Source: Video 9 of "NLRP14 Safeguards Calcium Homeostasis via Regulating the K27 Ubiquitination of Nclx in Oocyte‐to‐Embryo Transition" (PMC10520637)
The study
The authors remove the maternal proteins NLRP14 or UHRF1 from mouse oocytes and test oocyte quality, calcium, mitochondria and early development. For some tests, mature (metaphase II) oocytes are activated without sperm (parthenogenetic activation, PA) in calcium-free medium containing 10 mM strontium chloride.

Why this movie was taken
It is listed as the control for two movies of Uhrf1-deficient oocytes. Nine oocytes are seen in one field, in a single panel. Green is a calcium dye loaded into the cells (Fluo-4 AM or Fluo-8 AM; the paper does not say which for this movie), brighter when cytoplasmic calcium rises. Time-lapse confocal imaging; the printed clock, read as h:mm:ss, runs from 0:00:00 to 2:36:32. Frame interval and scale are not given. Unsure: no genotype is printed in the frames, and the paper's movie numbering is not fully consistent, so the control label rests on the supplement list.

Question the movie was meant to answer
How does cytoplasmic calcium behave over time in these oocytes during PA, and do the oocytes behave alike?

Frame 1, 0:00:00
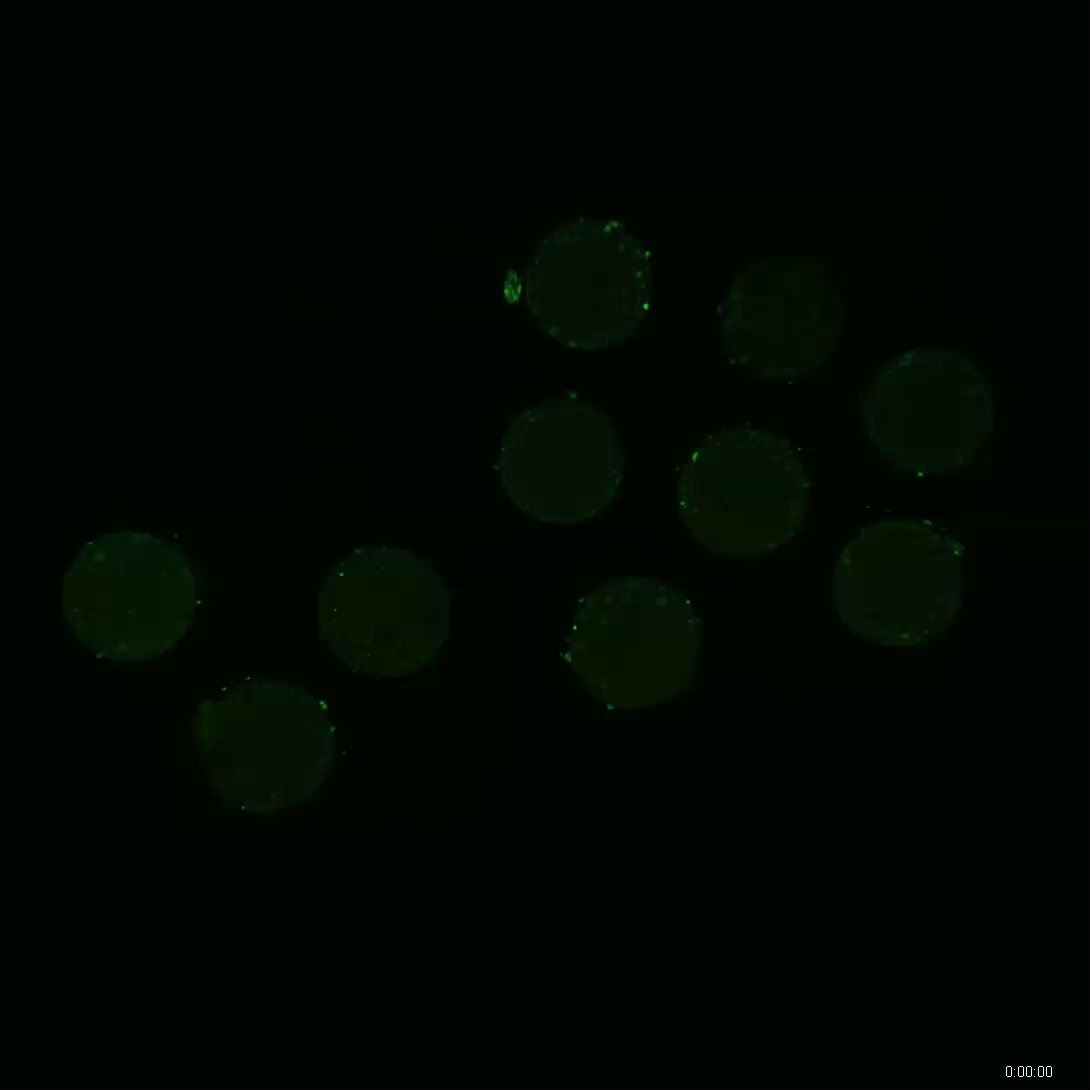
These are ten mature mouse oocytes, each a single large cell held at metaphase II until a calcium signal releases it. At fertilisation, sperm PLCζ generates IP3, which opens IP3R1 channels in the endoplasmic reticulum (ER). Calcium is released in repeated spikes, with pumps clearing the cytoplasm between them. Through CaMKII, the spikes trigger destruction of the arrest factor EMI2, so cyclin B falls and meiosis finishes; they also drive cortical granule release. Strontium replaces the sperm: in other work it enters through plasma membrane channels, notably TRPV3 [PMC7846092], and promotes IP3R1 opening. With no calcium in the medium, spikes must draw largely on internal stores, so the test probes strontium entry, store content, release and clearance. Strontium can also bind such dyes, so brightness may not report calcium alone.

At the start, all ten oocytes appear to be at rest: their cytoplasm is barely visible without brightening, and none stands out as spiking. The leftmost is the brightest, at about 1.4 times the typical cell, which could reflect dye loading or focal depth as much as resting calcium. Bright specks at the oocyte edges are probably trapped dye or adhering material, not local calcium release. The granule-filled oval body beside the uppermost oocyte and the bright bulge on the lowest one are possibly first polar bodies. The frame does not show whether strontium has already arrived.

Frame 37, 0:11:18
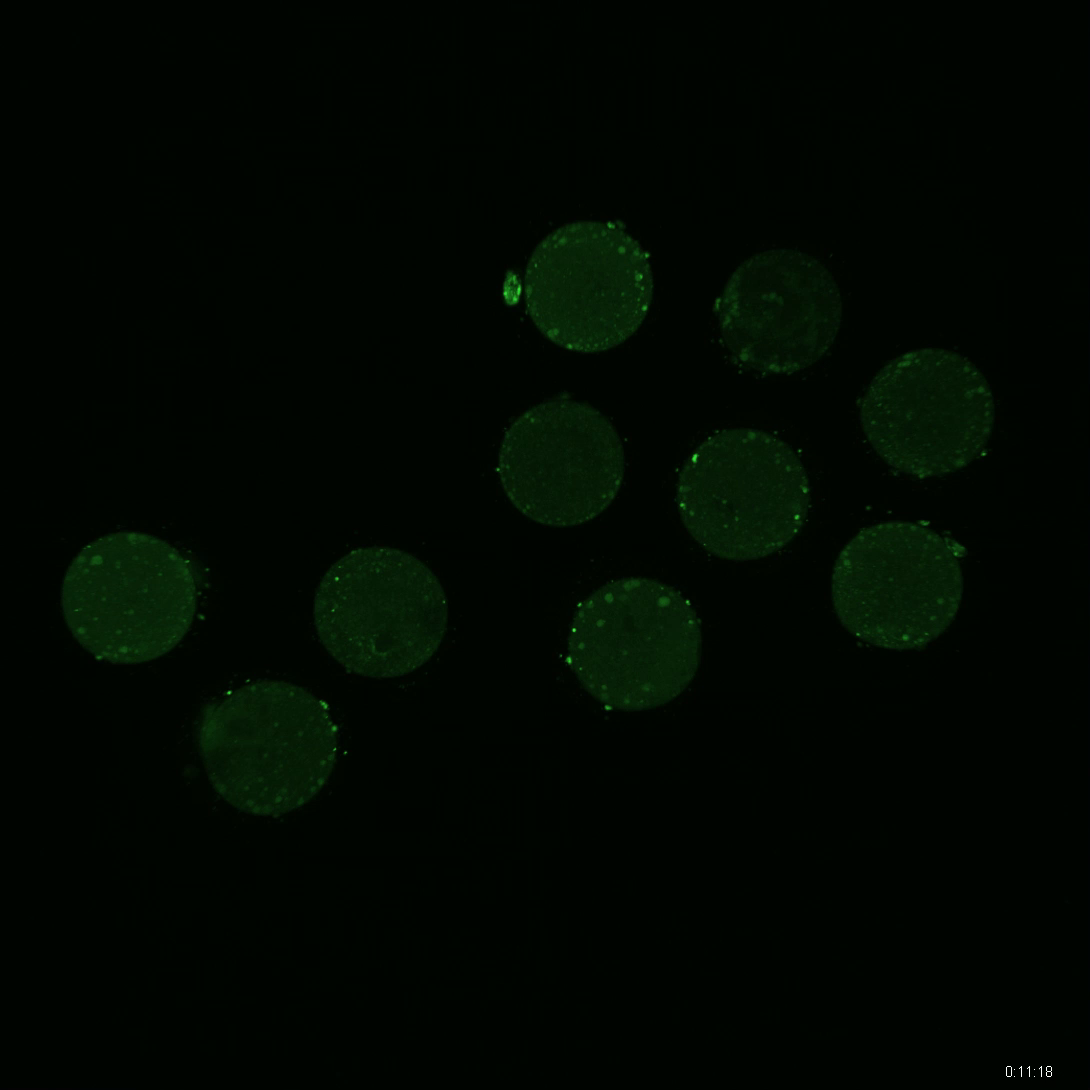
Cytoplasmic dye signal is creeping up in nearly all the oocytes over these eleven minutes, without a clear spike and recovery at the moments sampled. Strontium entering and binding the dye, store leak outpacing the pumps, or esterases still freeing dye from its AM form could each produce so slow and shared a rise.

The uppermost oocyte departs from this drift: its whole cytoplasm brightens more sharply in the last two minutes, perhaps the start of store release through IP3R1, though only a later fall would show a spike. Its neighbour toward the edge of the group stays dimmest, with patchy, strand-like signal, suggesting poor loading, uneven dye distribution or a compromised cell.

Many bright granules now lie within the cytoplasm and near the cortex, so not all the specks are adhering material. They persist, which fits dye trapped in vesicles better than brief calcium puffs; early compression may have hidden them.

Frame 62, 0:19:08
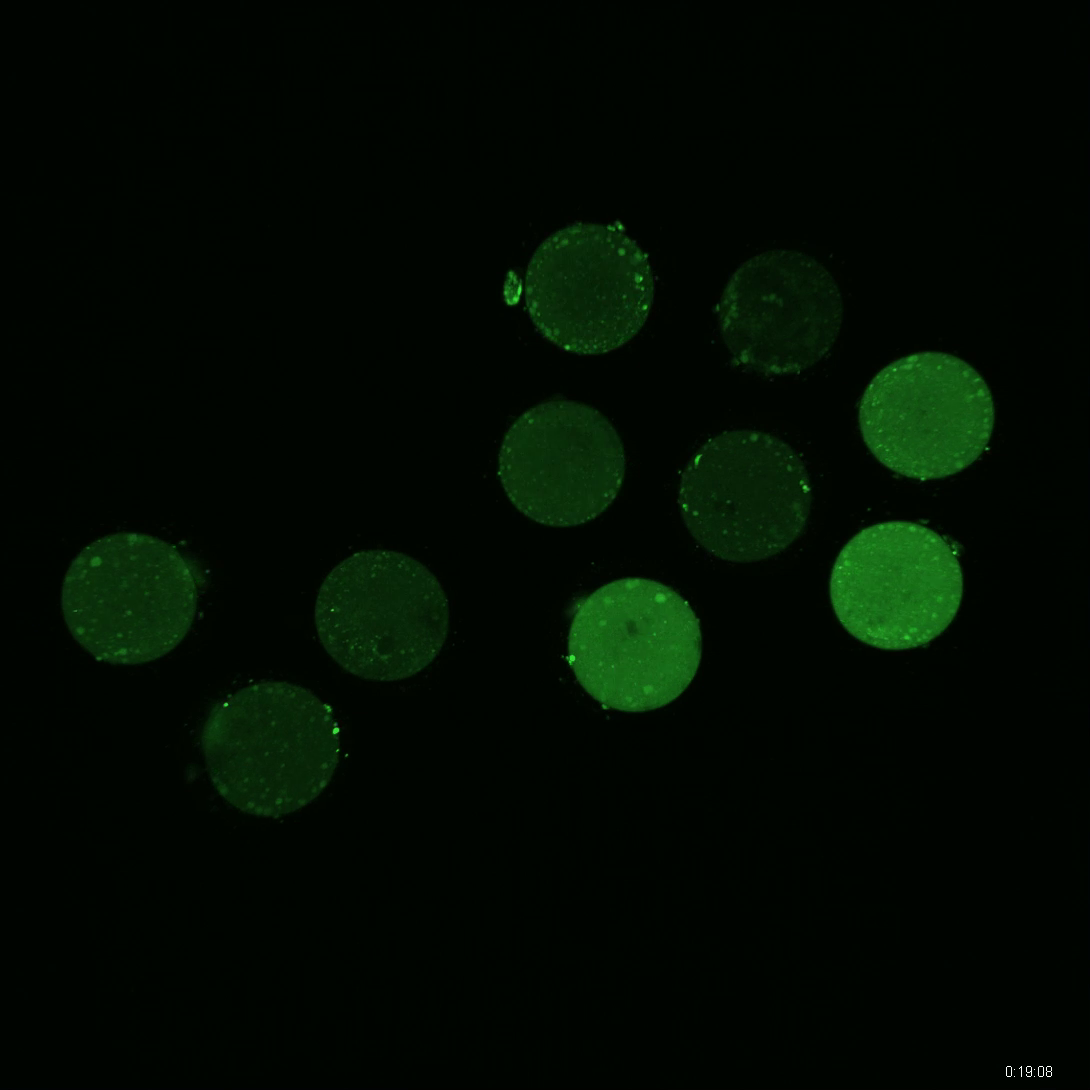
Oocytes are now firing their first large calcium transients, each on its own schedule. The uppermost one completes the test set earlier: its cytoplasm is bright by 0:12:33, stays raised past 0:17:53, then drops by 0:19:08, so its rise was a true transient lasting over five minutes. One oocyte at the group's outer edge jumps between 0:13:48 and 0:15:03, and two more by 0:16:38; these three are still high.

The switch from slow drift to a steep, whole-cell rise fits regenerative release: strontium sensitises IP3R1, and calcium released (or strontium itself) opens more receptors until the ER discharges. A prolonged first transient is typical of strontium in other mouse work. The plateau probably reflects release balancing clearance; the quick fall suggests receptors closing while pumps refill the ER or export calcium.

The staggered starts argue against a shared illumination change and suggest different thresholds or strontium entry. Of the rest, the oocyte below the uppermost is just brightening; the patchy one remains unresponsive.

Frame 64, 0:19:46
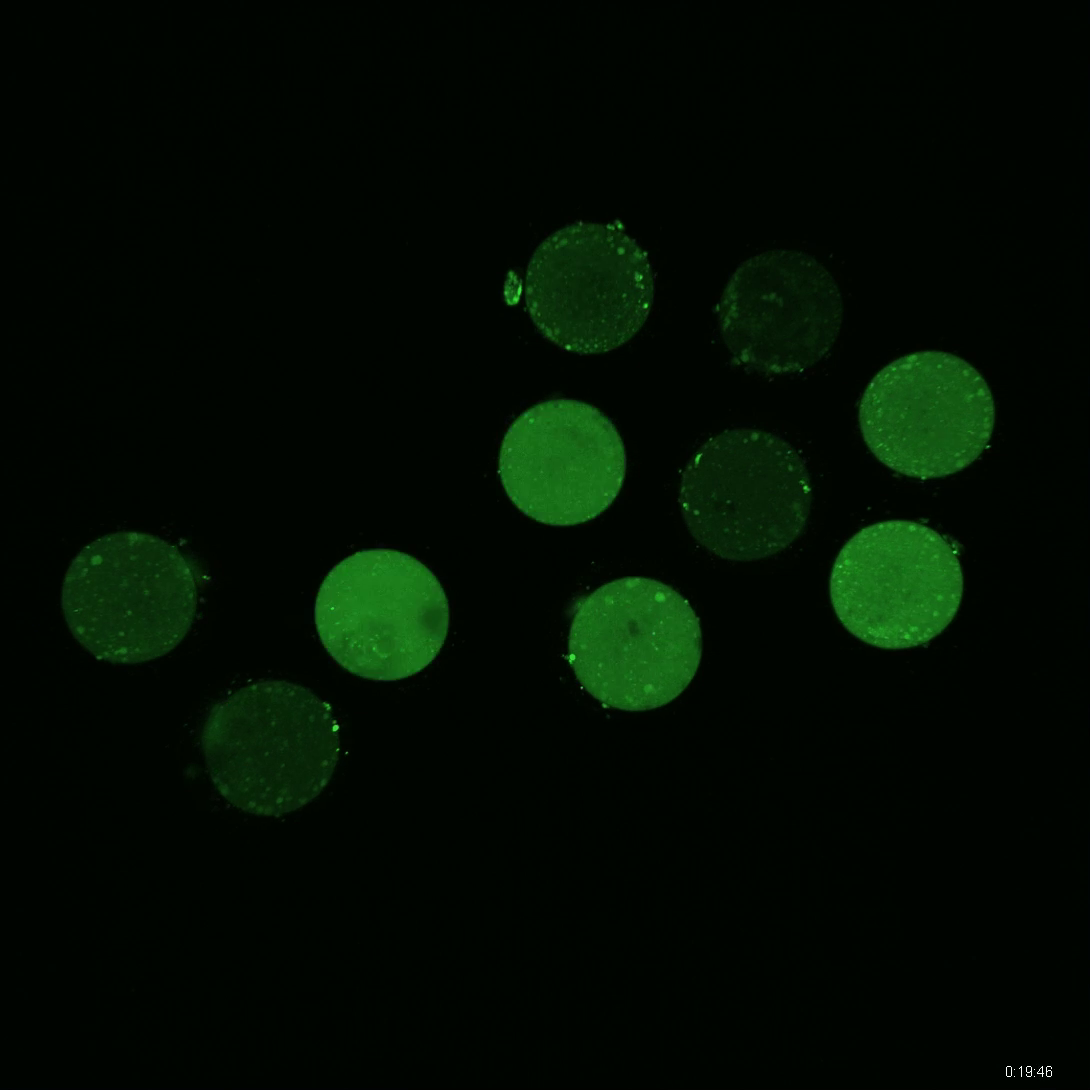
Two more oocytes discharge their calcium stores, each in a single step. The one below the uppermost and the one beside the leftmost still have dim cytoplasm at 0:19:27, yet both are bright throughout by 0:19:46. A whole-cell rise within 19 seconds fits regenerative IP3R1 release better than gradual strontium entry. In other mouse eggs such waves cross the cell in seconds, so sampling this sparse would miss where they began.

The first oocyte had a raised baseline beforehand, whereas the second was among the dimmer cells, so no single brightness marks the firing threshold; store filling or receptor sensitivity probably differs. Their shared timing may be coincidence, since they do not touch and their neighbours stay low.

The second oocyte's dark cortical patch, faintly visible before, probably excludes dye; it could be the spindle region or a vacuole. The three earlier responders hold their plateaus, which suggests that release still balances clearance there, so six of ten have now fired.

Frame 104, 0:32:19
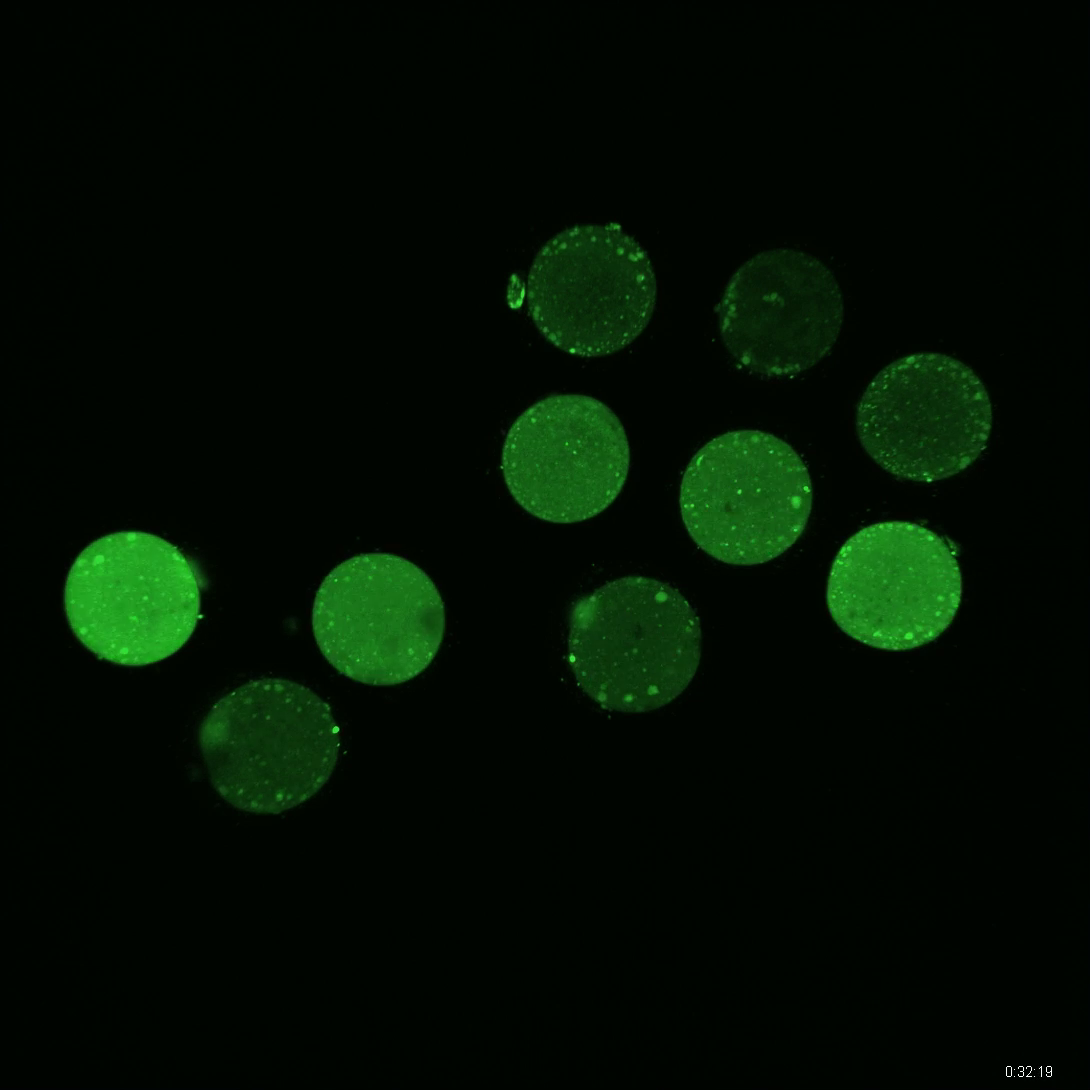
Repeated calcium release is now established: three oocytes recover from a first transient and fire again. The uppermost does so earliest, with two brief releases at 0:20:05 and 0:22:35 that last about one and one and a half minutes and reach much the same level as its long first one. The oocyte beside the leftmost falls to baseline by about 0:24, rests, and fires again at 0:31:41. The lower oocyte at the outer edge drops by 0:27:36 and refires at that same moment. Recovery then renewed release suggests SERCA pumps refill the ER with recaptured calcium, perhaps with strontium, while IP3R1 regains sensitivity. The uppermost cell's quick, short repeats may reflect stores only partly refilled.

Three more oocytes fire first: the lowest by 0:21:39 (back down by 0:27:17), the central one at 0:27:17 and the leftmost at 0:30:07. Nine of ten have now fired; only the patchy one has not.

Completed first transients range from about four minutes beside the leftmost to 14 in the upper outer-edge oocyte, and the one below the uppermost has stayed raised for over 12. Clearance, store load or strontium entry probably differs between cells; brightness alone cannot compare their calcium levels.

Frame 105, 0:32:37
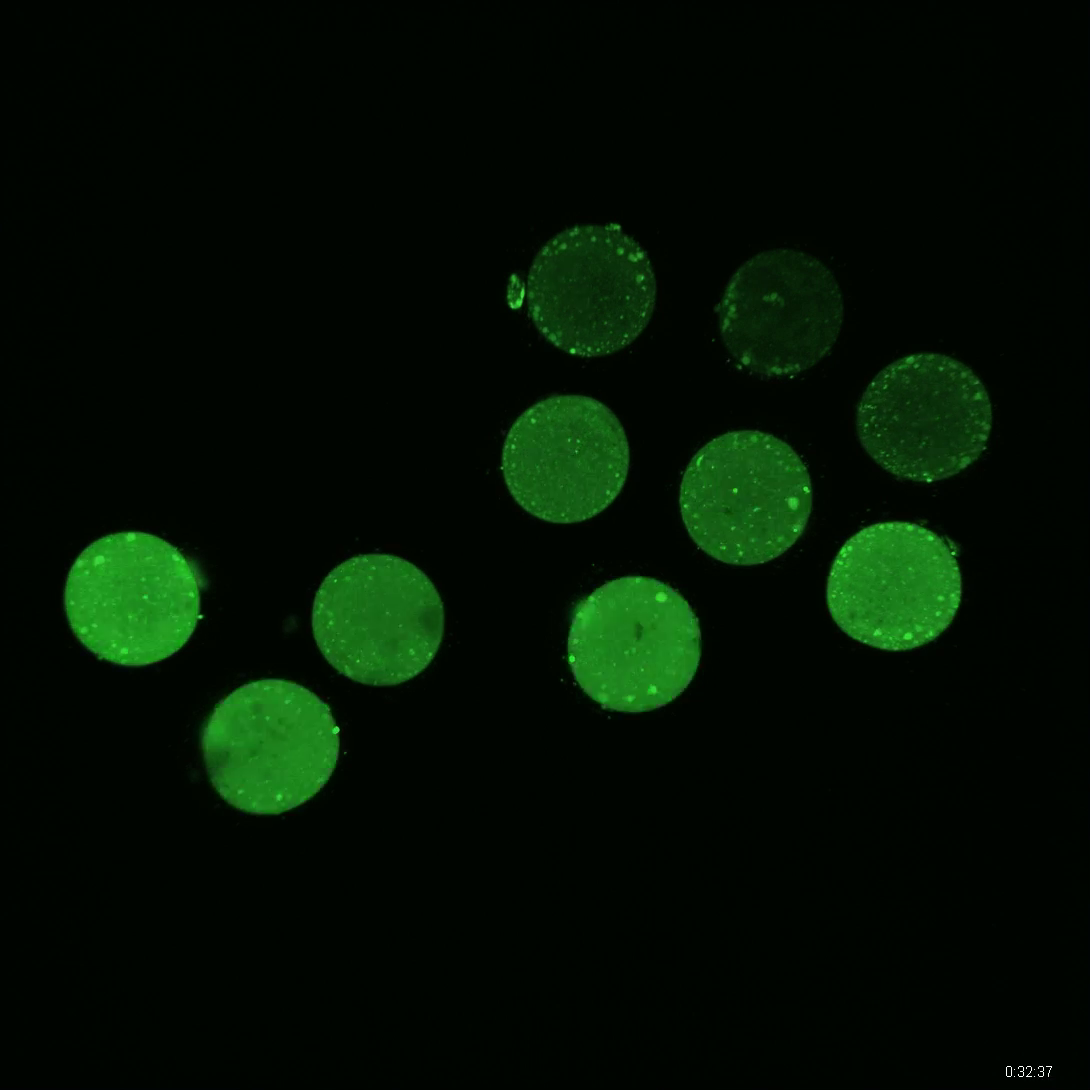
Two more oocytes reload and fire again while others clear calcium, so release and recovery run side by side in neighbouring cells. The lowest oocyte and the one between the central pair and the cell beside the leftmost go from resting to bright throughout within 18 seconds. Both had fired before, so their ER stores and IP3R1 channels must have recovered. The steepness again fits regenerative release. Their near-coincidence cannot be an illumination change, because other cells dim.

The oocyte beside the leftmost is already declining less than a minute after refiring at 0:31:41, whereas the outer-edge cell that refired at the same moment stays at its peak. Pumping, receptor closure or strontium load probably differs between them.

The oocyte below the uppermost and the central one also fade, but remain above rest. The former has been raised without a break since 0:19:46, nearly 13 minutes, so its first release is prolonged rather than a run of merged spikes. The patchy oocyte stays silent.

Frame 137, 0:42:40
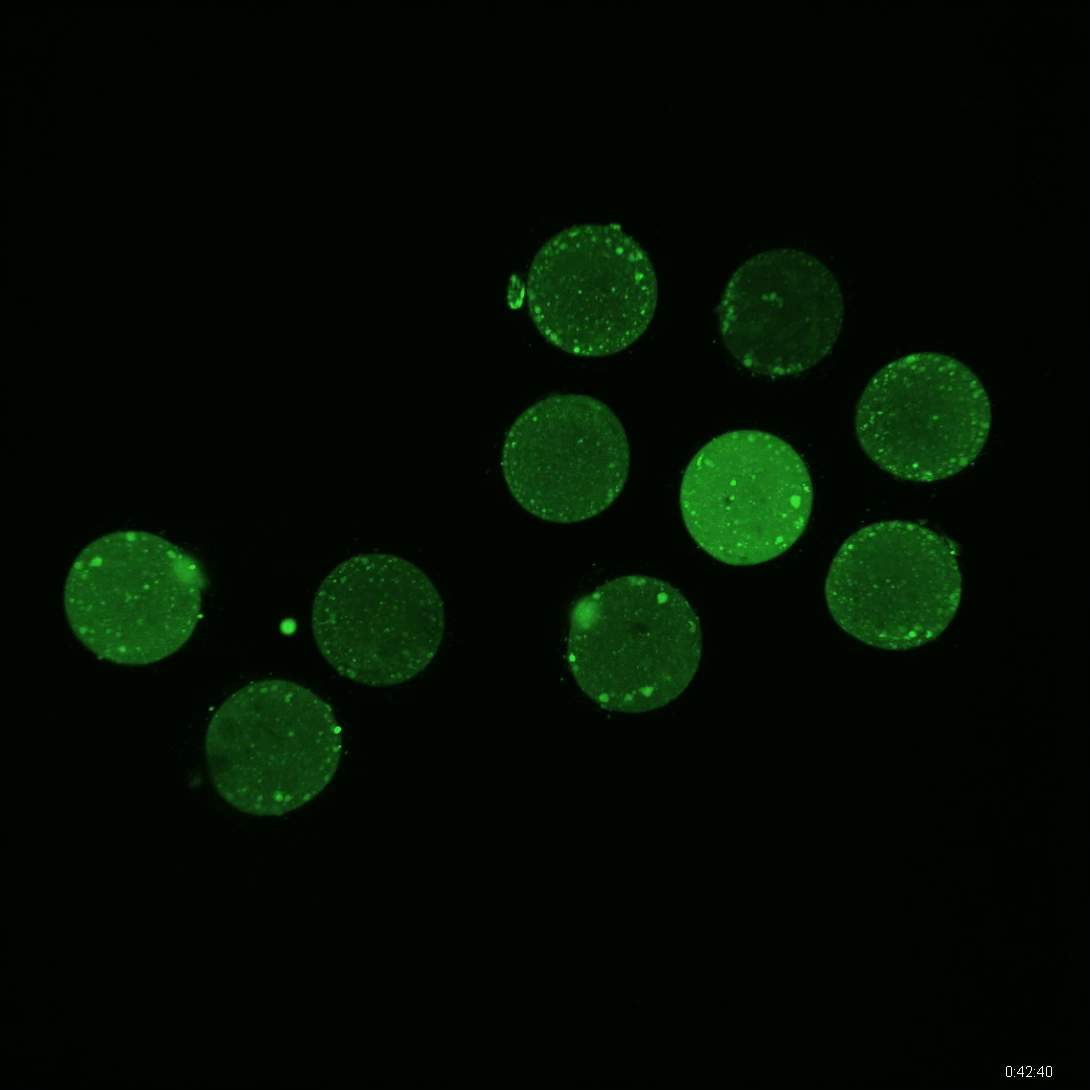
Asynchronous release and recovery continue, and eight of the ten oocytes have now fired at least twice. The upper outer-edge oocyte fires at 0:33:15, the uppermost at 0:36:42, the one below it at 0:37:39, and the central one at 0:41:24. Meanwhile the cells that were high at 0:32:37 clear their cytoplasm, all by 0:36:42, so strontium has not left them stuck in a calcium-raised state.

Most of these transients last two and a half to five minutes: the uppermost oocyte's lasts 4.7. Pauses differ more. The oocyte below the uppermost refires about four minutes after nearing rest, whereas the central one stays low for nearly eight. Store refilling or IP3R1 recovery probably sets each cell's pace.

The leftmost has shown only one transient and returns close to the level it had just before firing. It rests higher than the others by about the same factor as at the start, so heavier dye loading explains this better than poor recovery. The patchy oocyte remains silent. Bright bodies beside the leftmost and lower-middle oocytes persist and brighten as their cytoplasm dims; they may be first polar bodies. The similar bright cap on the lowest oocyte is gone by 0:41:24, perhaps through loss of its dye or a move out of focus.

